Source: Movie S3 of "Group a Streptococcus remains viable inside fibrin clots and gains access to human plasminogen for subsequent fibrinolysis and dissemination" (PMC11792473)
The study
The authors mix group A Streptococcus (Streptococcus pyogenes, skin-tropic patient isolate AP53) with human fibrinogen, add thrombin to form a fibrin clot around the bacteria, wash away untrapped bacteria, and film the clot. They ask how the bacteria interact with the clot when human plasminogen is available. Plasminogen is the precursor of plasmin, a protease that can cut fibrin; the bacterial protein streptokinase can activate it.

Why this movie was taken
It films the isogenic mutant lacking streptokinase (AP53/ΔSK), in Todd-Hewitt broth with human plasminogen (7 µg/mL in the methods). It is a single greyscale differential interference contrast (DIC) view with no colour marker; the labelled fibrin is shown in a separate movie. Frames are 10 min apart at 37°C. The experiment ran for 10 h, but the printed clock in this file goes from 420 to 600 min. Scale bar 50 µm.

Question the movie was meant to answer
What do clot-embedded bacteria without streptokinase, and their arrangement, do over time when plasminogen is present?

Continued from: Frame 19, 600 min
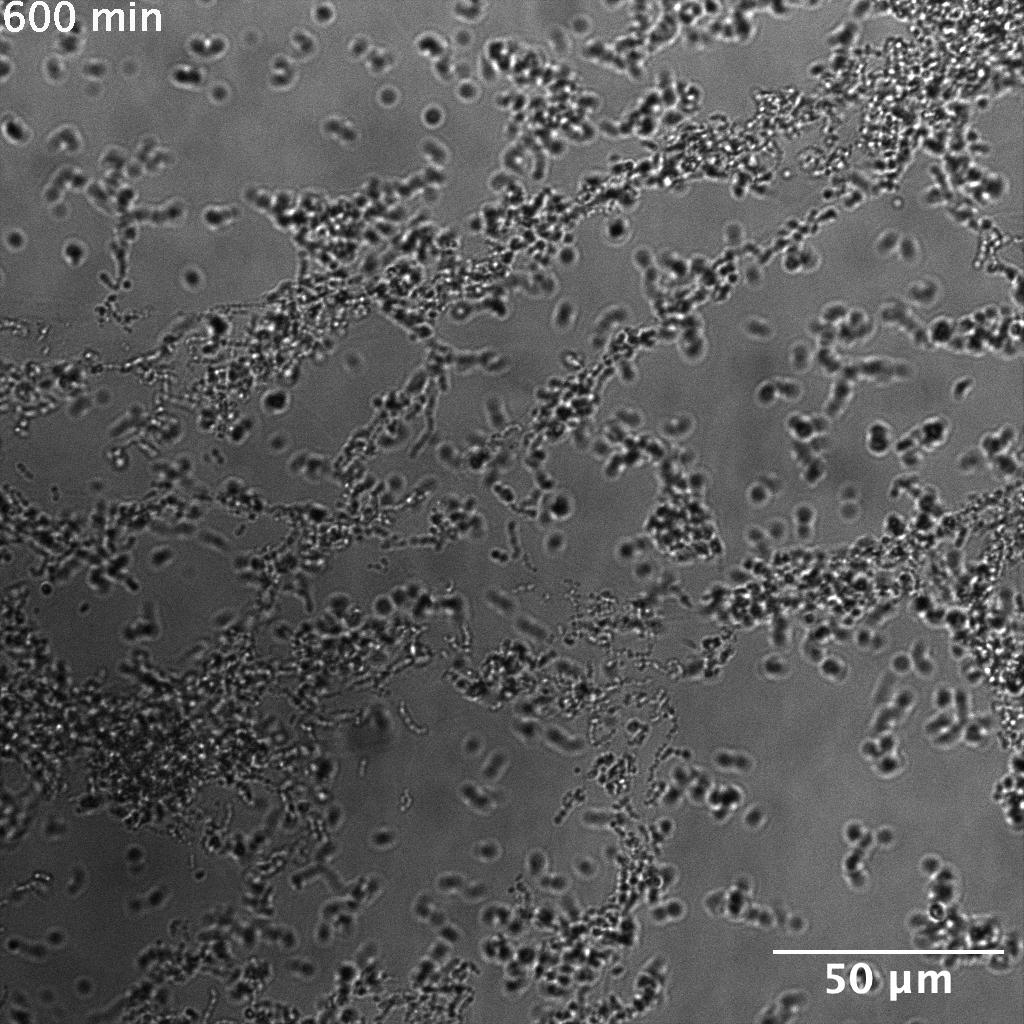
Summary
Thrombin-made fibrin holds non-motile group A streptococci. Wild-type streptokinase would turn human plasminogen into fibrin-cutting plasmin; this mutant retains the plasminogen and clot but lacks that activator. At 420 min the cocci already form dense clusters and branching cords, which follow thick fibrin bundles in the labelled-fibrin movie of the same field. Pairs and short chains lie in the fibrin-poor spaces between them. From 420 to 600 min the cords keep their branch points and nearly all cells hold position, apart from a whole-field drift of about 1.3 µm and about 0.5 µm of extra creep by a sparse central patch, shared by its fibrin. A few cells are loose: a small cluster swings on a tether throughout, a coccus-like body visits at 440 min, another arrives by 450 min beside a cord tip and stays, and a curled chain appears only at 460 min. Chains show no clear lengthening and cells no widespread fading over three hours, suggesting a population growing very slowly or resting.

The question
With plasminogen present, streptokinase-deficient bacteria stay in place as clustered cords and scattered chains, with little net growth and no visible mass release. Comparing 420, 520 and 600 min shows this best; 440 to 460 min shows most of the loose-cell exceptions. The movie answers the question partly. It clearly shows that the late arrangement persists, but the first seven hours, when the cords formed, are missing. Fibrin is not labelled in this view, but its companion movie shows the bundles still in place at 600 min. In the companion wild-type movie with plasminogen, the labelled fibrin largely disappears and the cords are torn and rearranged between about 210 and 270 min. Earlier work with this strain also detected no fibrinolysis by mutants lacking streptokinase (PMC8230121). Together these support missing streptokinase as the cause, although slow cutting cannot be excluded and a mutant without plasminogen is not shown. Stillness of the lone cells is weak evidence, because wild-type chains also hold their places after their clot has gone.

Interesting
First, growth is not seen, without obvious lysis. The cells could be resting and perhaps antibiotic-tolerant, or dead but intact. This movie cannot show whether growth stopped or was slow from the start; a companion movie of wild-type cells in fibrin also shows little growth over 10 h, so confinement in fibrin may itself go with slow growth. I am fairly sure there is little net growth, but unsure of viability. Live/dead staining, plating, and adding fresh broth at 420 min would test this.

Second, the cocci favour the fibrin bundles, while many cells stay scattered in spaces with little fibrin. Bundles could bind the bacteria or guide growth, or clumps could have gathered fibrin as the clot formed. The overlap with fibrin is clear, its cause is not, and the scattered cells may sit on the dish. Imaging labelled fibrin and bacteria through depth from time zero, and comparing fibrinogen-binding (M protein) mutants, would separate these.

Third, a few cells are loosely held. The swinging cluster and the arrivals show open fluid beside the bundles. The fine chains in the sparse central patch do shift, but their fibrin moves with them, so they are riding a slowly creeping strand and are not shed. I am confident of these motions, but not of where the arrivals came from. Faster imaging through depth and counting bacteria in the overlying broth would help.

